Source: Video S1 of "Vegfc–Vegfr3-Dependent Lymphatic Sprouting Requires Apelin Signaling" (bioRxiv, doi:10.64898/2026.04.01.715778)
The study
The authors ask what Apelin, a ligand for a G protein-coupled receptor, does when venous and lymphatic endothelial cells (ECs) form in the zebrafish trunk. They use mutants, overexpression and live confocal imaging.

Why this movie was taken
To follow EC behaviour over time in the posterior cardinal vein (PCV), the lower of the two horizontal trunk vessels, below the dorsal aorta; intersegmental vessels run vertically above. Sibling controls and apln mutants are compared, from 30 to 46 hours post fertilization. Red is kdrl:HsHRAS-mCherry (EC membranes); green is fli1a:nEGFP (EC nuclei). Spheres are added by analysis: dark blue for ECs remaining in the PCV, light blue for ECs in venous sprouts, magenta for ECs in lymphatic sprouts. The file opens with a title card. The last frame shows one embryo, so genotypes may be shown in turn; this is unsure. A clock is at lower right; the scale bar appears to read 30 µm.

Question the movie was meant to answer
How do ECs of the PCV behave over this period in each genotype, and where do the tracked cells end up?

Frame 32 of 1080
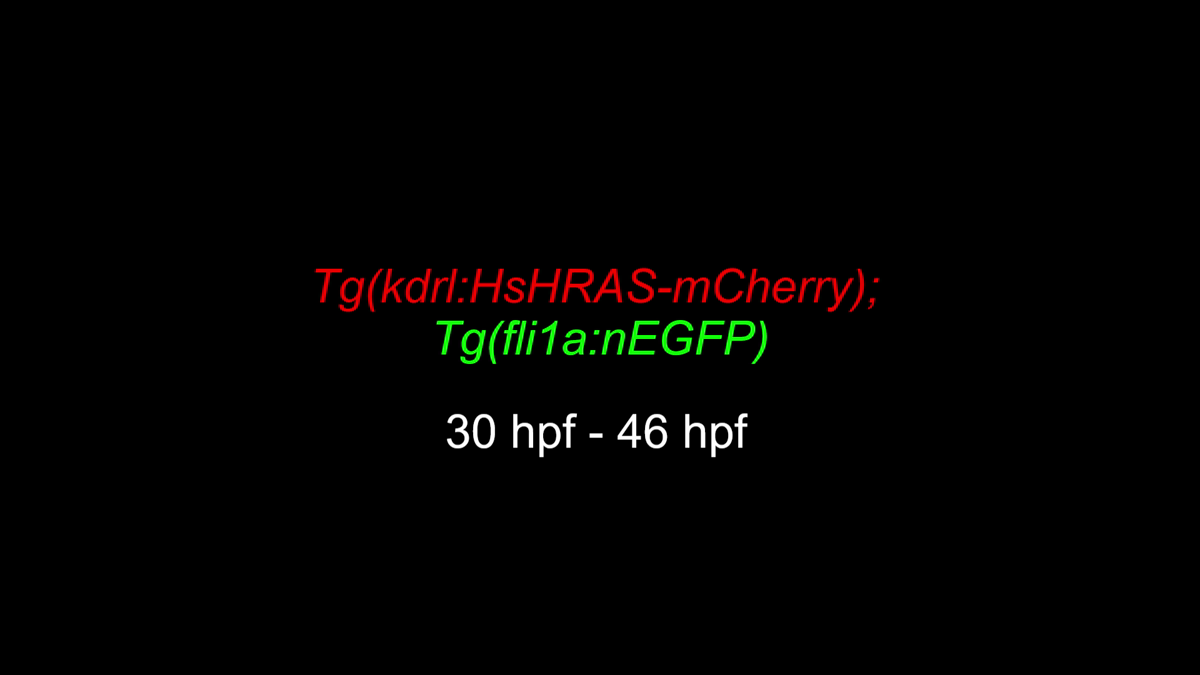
The system is the trunk vasculature of the zebrafish embryo as it makes its second wave of sprouts. From other work, by about 30 hpf the dorsal aorta and the posterior cardinal vein (PCV) already carry blood, and aorta-derived intersegmental vessels have grown up between the somites. Over the following hours, Vegfc acting through Flt4 drives PCV endothelial cells to divide and sprout dorsally, and some of them switch on Prox1, a lymphatic fate regulator. Some sprouts join an intersegmental vessel and turn it into a vein; others move to the horizontal myoseptum as lymphatic precursors. The PCV therefore has to share its cells among three fates: staying in the vein, venous sprout or lymphatic sprout.

The experiment asks whether losing Apelin changes that allocation, through cell division, departure from the vein or choice of route. The HRAS-mCherry membrane marker outlines vessels and sprouts, while nuclear EGFP lets each cell and its daughters be followed. Neither marker reports lymphatic identity, so fate must be read from where cells end up.

No tissue is visible yet: the title card gives only the two transgenes and the 30–46 hpf window, which spans the expected sprouting period, so the starting state of either genotype remains unknown.

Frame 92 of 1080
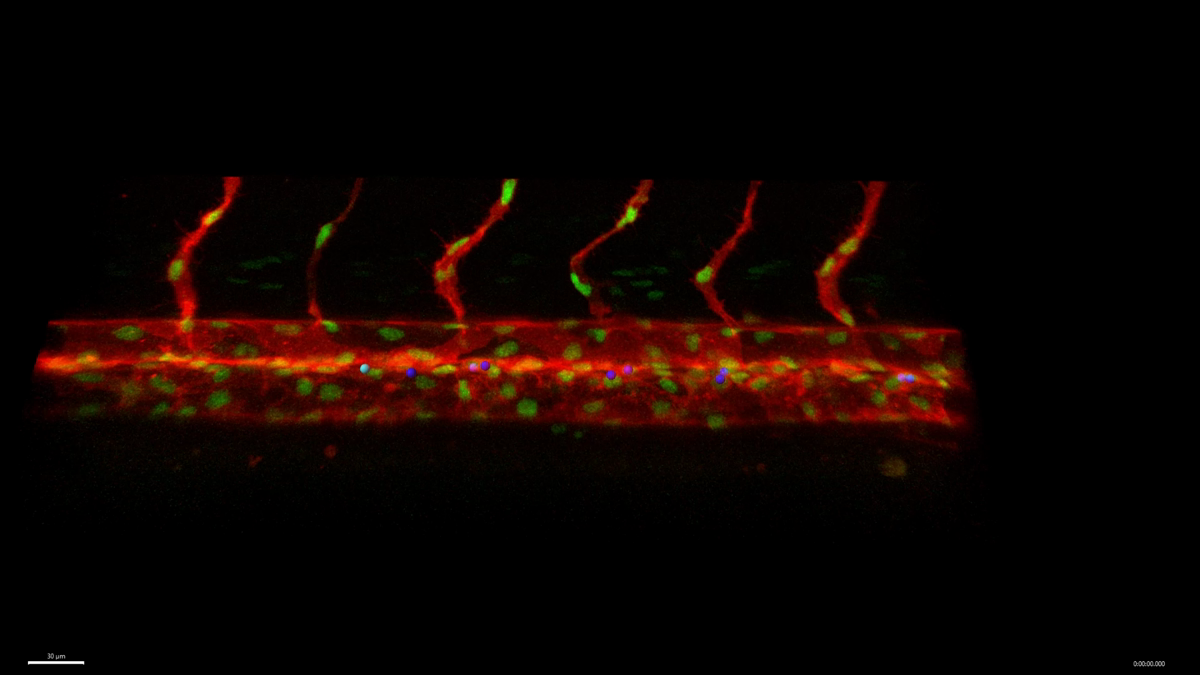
At the start of the recording (clock at zero, about 30 hpf), the PCV has not visibly sprouted. It lies directly beneath the dorsal aorta, and the intersegmental vessels join the aorta rather than the vein, so this embryo still has its primary, artery-derived network. Those vessels differ in calibre, some broad and others thread-like, probably because they are at different stages of lumen opening; several still carry fine filopodia.

All the tracked endothelial cells sit along the dorsal PCV wall, where its membrane signal merges with the aortic floor. In other work, this dorsal side is where Vegfc-responsive, Prox1-positive cells arise. Spheres marking cells that will stay in the vein lie beside ones marking future lymphatic-sprout cells, with a venous-sprout cell nearby. These labels come from later positions, so they do not show that fate is already fixed; starting position along the vein alone does not obviously separate the fates. The genotype is not labelled here.

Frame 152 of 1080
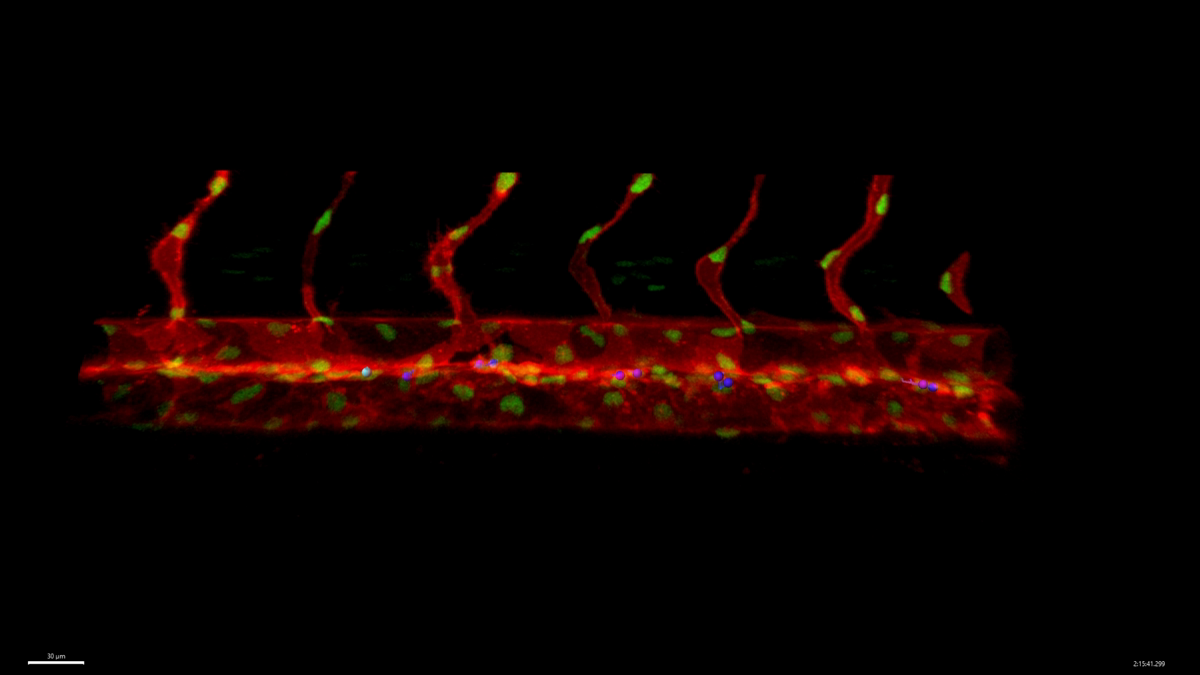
Over the first two and a quarter hours (clock 2:15, about 32 hpf), the PCV begins to send out membrane while the artery-derived vessels open. Near the far end, a column of membrane now rises from the dorsal PCV most of the way up the aortic flank. Beside the thread-like vessel near the venous-sprout cell, a fine strand crosses the flank and a small filopodial tuft passes the aortic roof. A bright aortic cell edge could imitate either strand, but both are new, and secondary sprouts are reported from about 32 hpf (PMC8205915). No tracked nucleus has followed.

At least three intersegmental vessels change from thin stems to hollow bulges by about one hour, and the vessel at one end follows. Their unequal calibre therefore partly reflects lumen stage. Blood pressure probably drives the opening, though membrane rearrangement could contribute. Some nuclei shift dorsally, so their cells are probably still migrating.

Tracked PCV cells stay at the dorsal wall. Two overlapping pairs separate without adding a cell, and the three labels remain intermingled.

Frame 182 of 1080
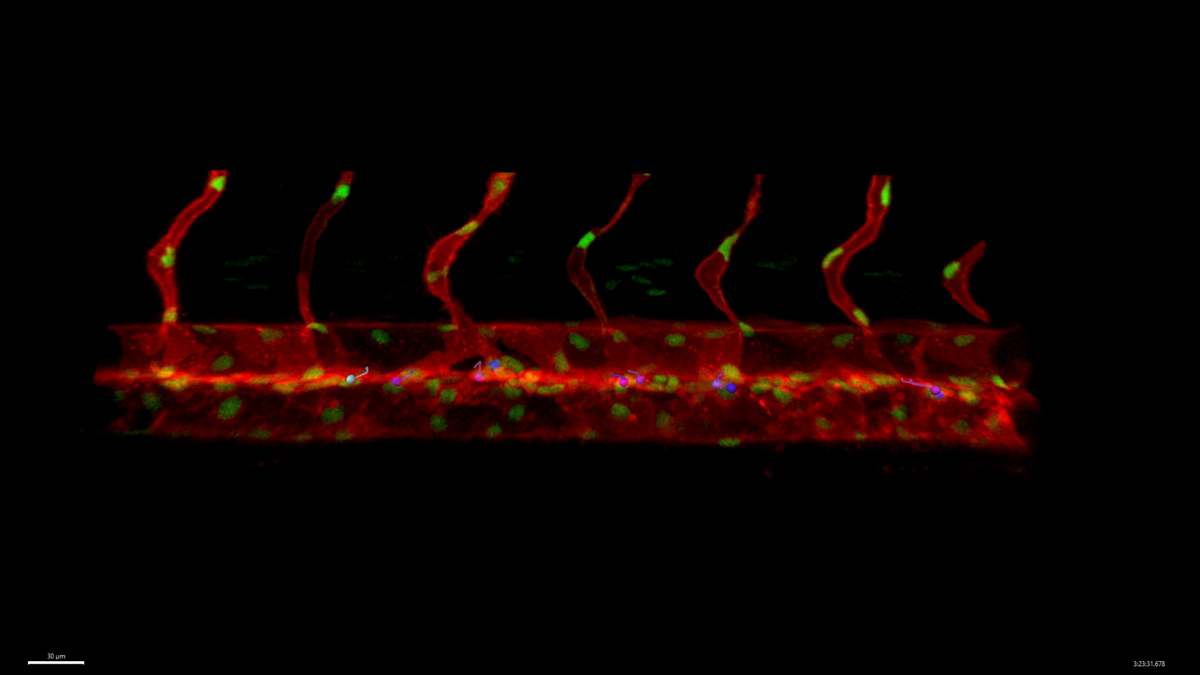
By 3:23 (about 33.4 hpf) the early PCV protrusions have persisted or grown, while every tracked nucleus is still at the dorsal wall. The far-end column now nearly reaches the aortic roof, and the strand beside the venous-sprout cell stands out more clearly across the aortic flank, although its filopodial tuft has faded. Membrane is therefore exploring well before any tracked cell body departs.

The intersegmental vessels are maturing into tubes. Next to the venous-sprout cell, the outermost vessel changes from a bulge with a narrow neck to a more even, double-walled tube, and its neighbour's lumen reaches further dorsally. Filopodia are sparser on two vessels, so their cells are probably shifting from exploring to maintaining a lined tube. Other vessels keep thin upper parts, so opening is not synchronous. One nucleus climbs about 20 µm while another slips ventrally, suggesting that cells rearrange within the tubes.

PCV tracks run mostly along the vein, partly reflecting trunk elongation or drift. The future-lymphatic cell in the cluster nearer the aorta is no higher than its vein-retained neighbour.

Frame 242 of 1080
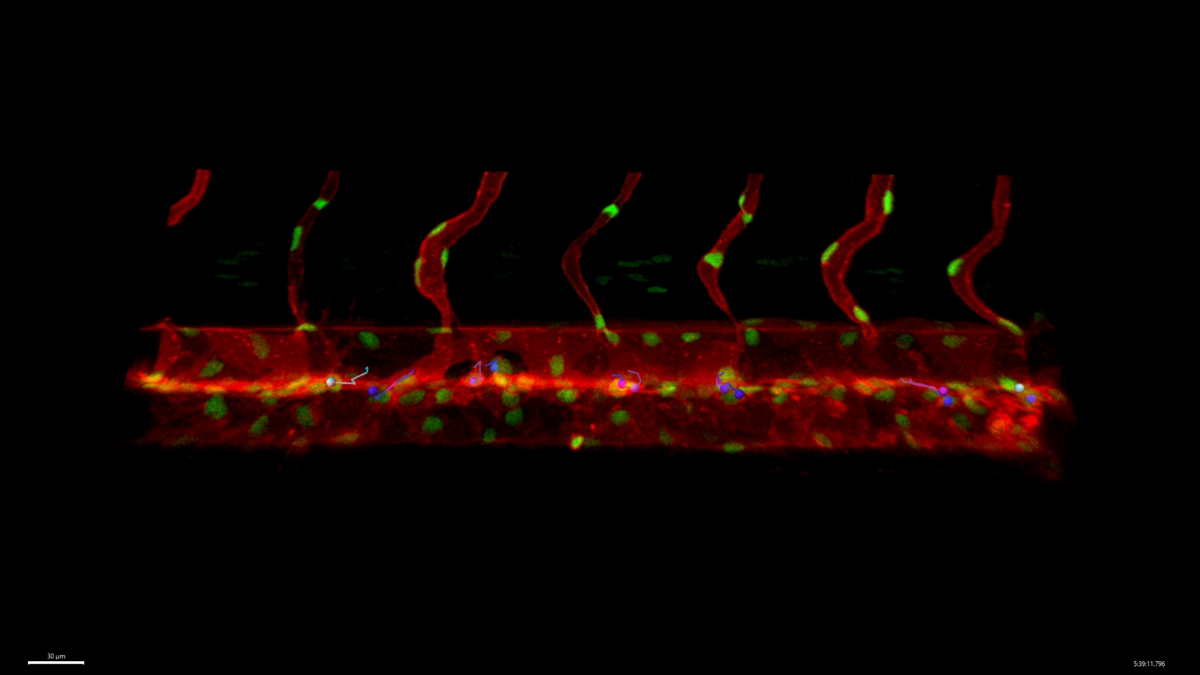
By 5:39 (about 35.7 hpf) the PCV protrusions are rearranging, and they do not all advance. The far-end column has shrunk to a short branched remnant, having already shortened at 4:31. The strand above the venous-sprout cell instead branches, and several filopodia now extend past the aortic roof beside an intersegmental vessel. That cell has moved roughly 7 µm closer to the vessel's base, although its nucleus remains in the vein, so protrusion precedes departure. An aortic origin for some filopodia is possible.

In that same vessel, one nucleus enlarges and is replaced by two, probably a division. The tube below pinches and then partly reopens, so lumen opening can reverse.

Near the far end of the vein, a vein-retained cell now lies just below its future-lymphatic neighbour, and a newly visible venous/vein-retained pair shows the same order. Another cluster shows the reverse, so dorsoventral sorting remains incomplete. The outermost intersegmental vessel's missing lower part probably reflects loss from the imaged volume, not regression.

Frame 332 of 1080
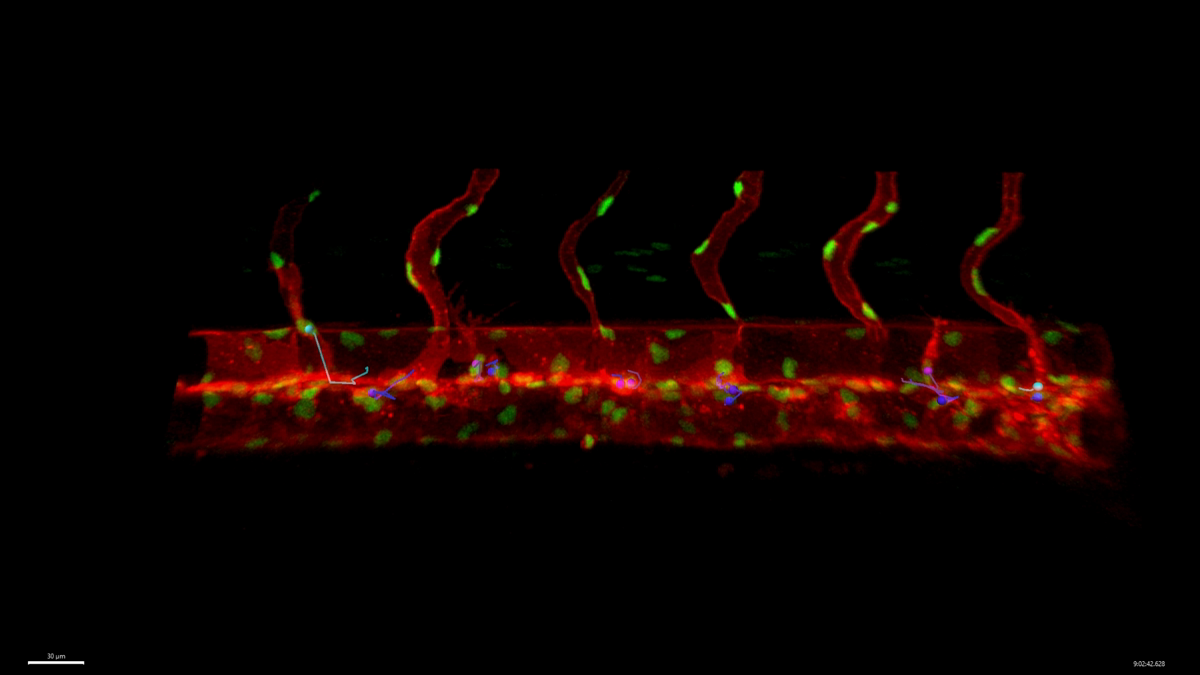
By 9:02 (about 39 hpf), cell bodies are starting to follow membrane out of the PCV. The first venous-sprout nucleus stays at the dorsal wall until at least 6:47, then is about 25 µm higher, beside an intersegmental vessel's base, by 7:54. Its passage along the earlier strand supports a PCV rather than aortic origin for that membrane.

Near the far end, the shrunken protrusion regrows: it is branched at 6:47, thick and at the aortic roof by 7:54, and bears filopodia past the roof by 9:02. Only then does the future-lymphatic nucleus rise into its base, while its vein-retained neighbour stays put. The next sprout reaches an intersegmental vessel and looks continuous with it, although the venous-sprout nucleus remains at the vein. Leading membrane thus seems to explore before the cell body follows, probably under Vegfc–Flt4 guidance; a shared lumen is not yet shown.

In that vessel, a basal nucleus moves dorsally. Its neighbour shows nuclear EGFP spreading along the wall, then two nuclei: a division. Mid-vein lymphatic cells lag.

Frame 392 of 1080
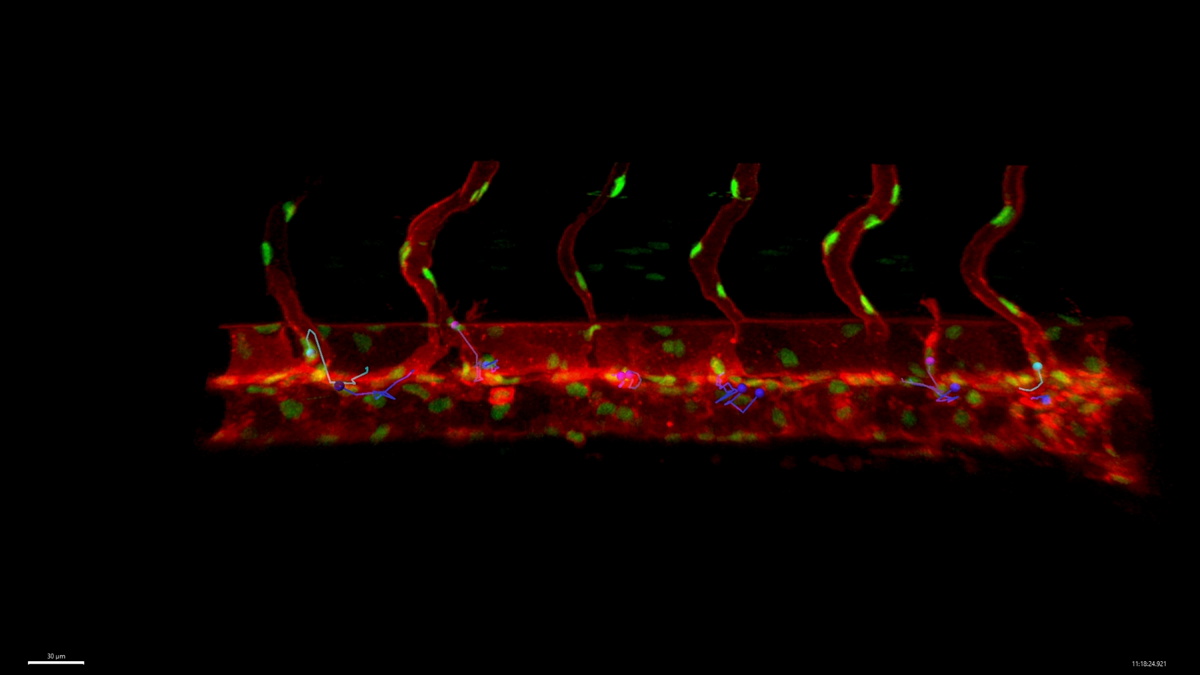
By 11:18 (about 41.3 hpf), departing cells are taking separate routes, and not all move steadily upward. Beside the second intersegmental vessel, a future-lymphatic nucleus rises roughly 20 µm to the aortic roof, mostly after 10:10, while its vein-retained partner stays near the vein. The surrounding filopodia were there first, supporting protrusion before cell-body movement.

Near the far end, the lymphatic sprout sends a fine process about 20 µm past the aortic roof; it then becomes shorter and blunter while its nucleus remains at the base, probably as exploratory membrane is retracted or consolidated.

The neighbouring venous nucleus climbs about 10 µm into a connection that has widened and become double-walled, suggesting lumen formation, although vein-to-vessel flow is unproven. The vessel's basal nucleus has descended again toward it, so cells on both sides of the junction are rearranging. The first venous-sprout nucleus also slips back roughly 14 µm, probably through rearrangement at the new junction. Mid-vein lymphatic cells still have not left.

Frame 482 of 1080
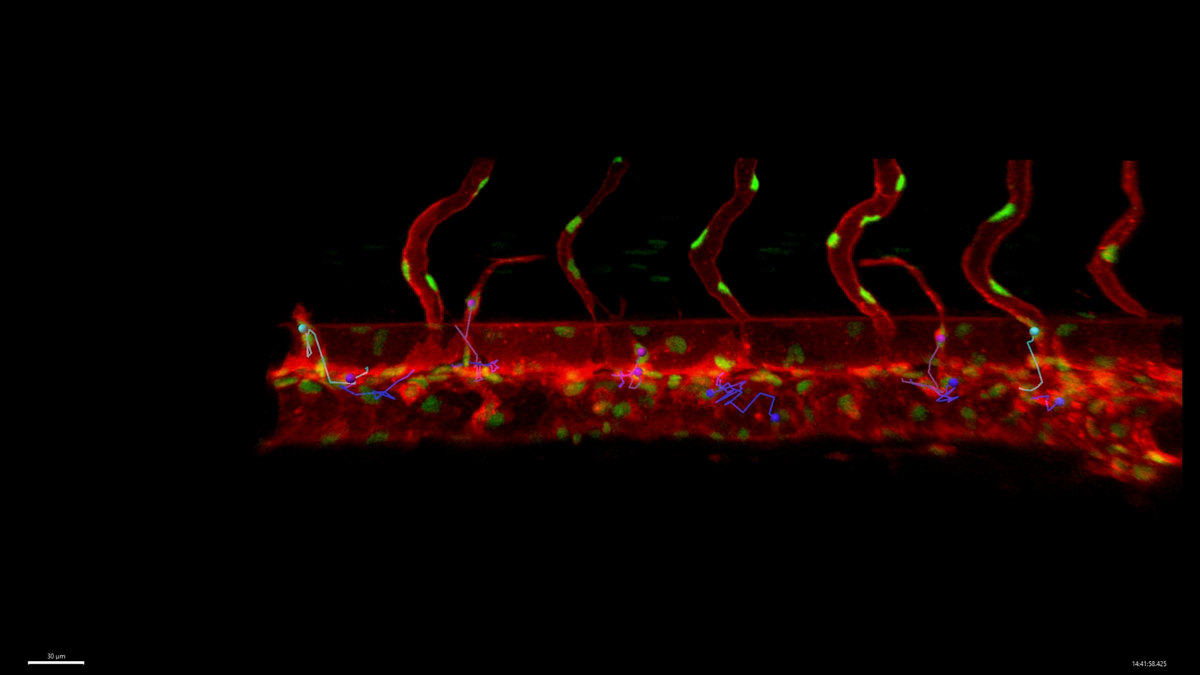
By 14:41 (about 44.7 hpf), both leading lymphatic sprouts have changed from climbing to running along the trunk. The far-end sprout re-branches by about 12:26, so its earlier shortening was only a pause; it then lengthens and turns toward a neighbouring intersegmental vessel, apparently touching it in projection. The sprout by the second vessel resolves its branched tip into one slender process turning the opposite way. Both turn about 30–35 µm above the aortic roof, probably at the horizontal myoseptum, where in other work Cxcl12a helps guide lymphatic precursors. Their nuclei trail, the second dipping before rising past the roof after 13:34.

Both venous-sprout nuclei instead climb to near the aortic roof, the far-end one mostly by 12:26 within its vessel connection, and the first recovers its lost height. A mid-vein lymphatic nucleus finally rises about 10 µm, so departure is staggered, while a vein-retained cell shifts ventrally within the PCV wall.

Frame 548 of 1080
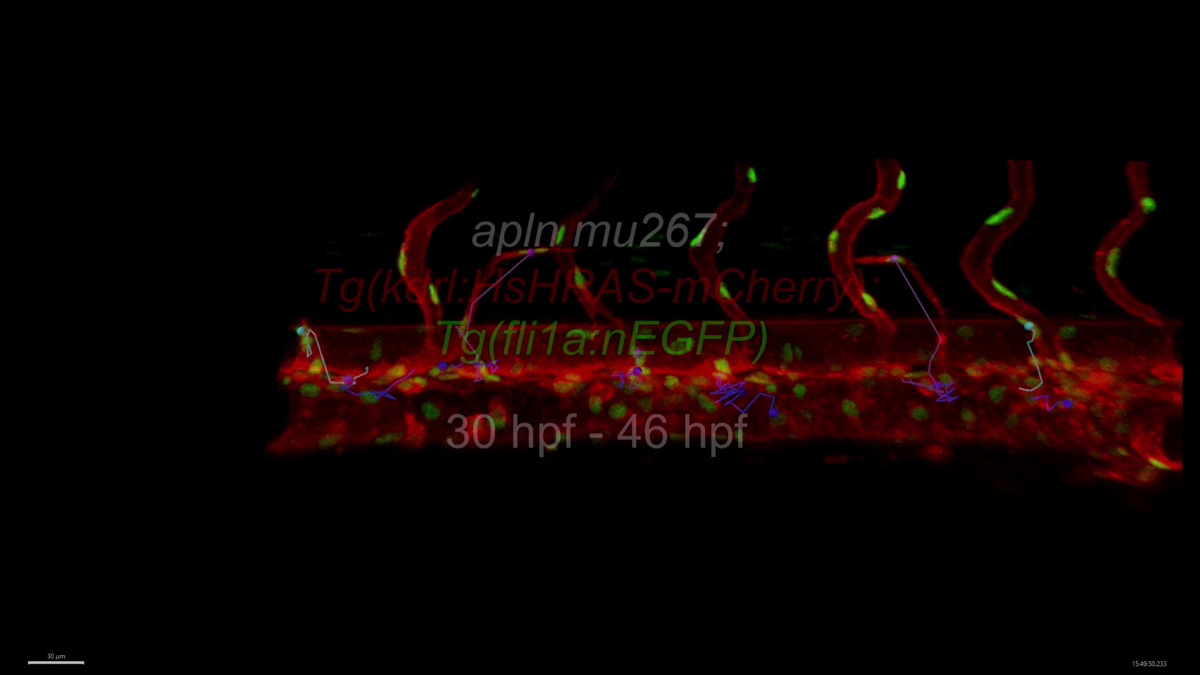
By 15:49 (about 46 hpf), both leading lymphatic precursors have brought their cell bodies up to the likely horizontal myoseptum, completing the protrusion-first pattern. Their nuclei travel roughly 40–50 µm in about 68 minutes, the fastest move of these tracks, and come to lie elongated within the trunk-wise processes, probably squeezed along by actomyosin behind an anchored tip. One tip now crosses its neighbouring intersegmental vessel in projection, and an untracked nucleus rises behind that leader, so the sprout is probably multicellular. Both venous nuclei stay near the aortic roof, holding their vessel connections.

Mid-vein, the intersegmental vessel's base now appears joined by membrane to the raised lymphatic-labelled nucleus, though simple overlap is possible. Its companion is still at the vein wall, so the labels cannot rest solely on final nuclear position, as I implied.

An *apln* mu267 card now fades in over this last time point, so the first embryo was probably the sibling control; the mutant has not yet been seen.

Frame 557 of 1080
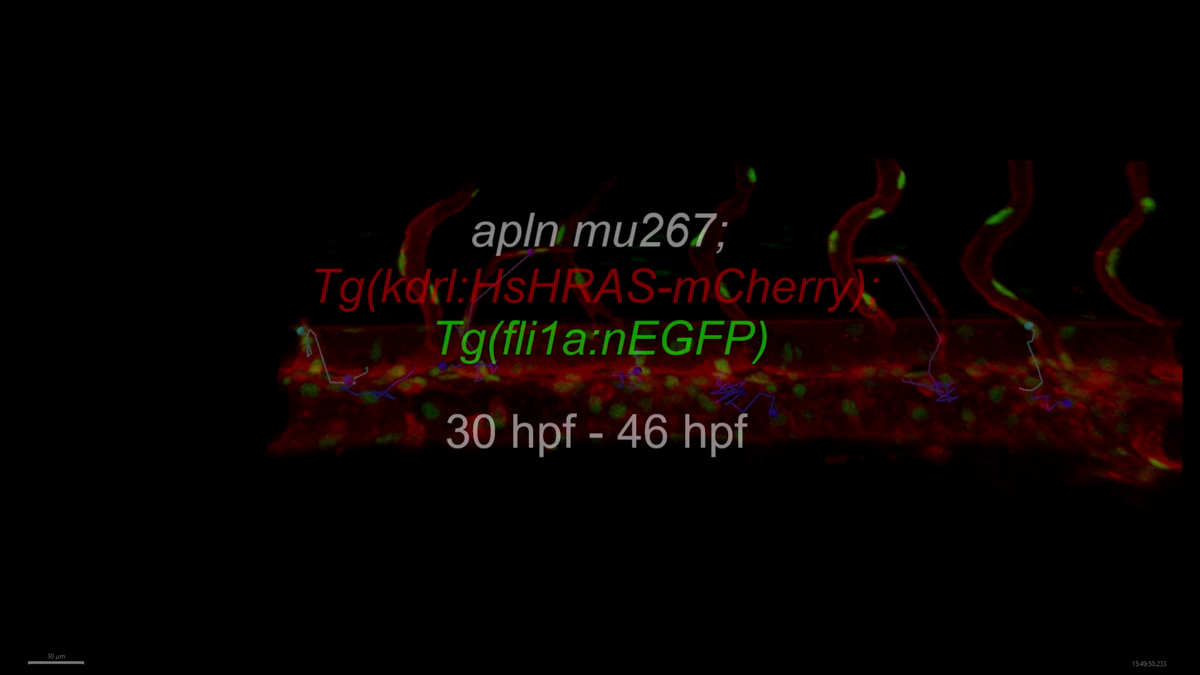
The first embryo's vasculature does not change over this interval: the clock holds at 15:49 and every nucleus and sprout keeps its place, so the dimming is a fade between embryos, not loss of either marker. The order of the cards suggests that this embryo is the sibling control.

Its last state is the benchmark for the mutant. Two lymphatic sprouts have left the PCV and run along the trunk at the likely horizontal myoseptum, two venous-sprout cells sit at intersegmental vessel bases, and their vein-retained neighbours remain in the PCV.

The *apln* mu267 card gives the same 30–46 hpf window, so timing can be compared directly. In other work, Apelin signalling through its receptors promotes endothelial migration and filopodia in sprouting intersegmental vessels, and both receptor genes are expressed in the PCV (PMC7567607). If PCV cells use it similarly, mutant cells might protrude less, leave late or stay in the vein; a change in venous versus lymphatic route would instead suggest an effect on fate or guidance. No mutant tissue is visible yet, and one embryo per genotype would only illustrate a difference.

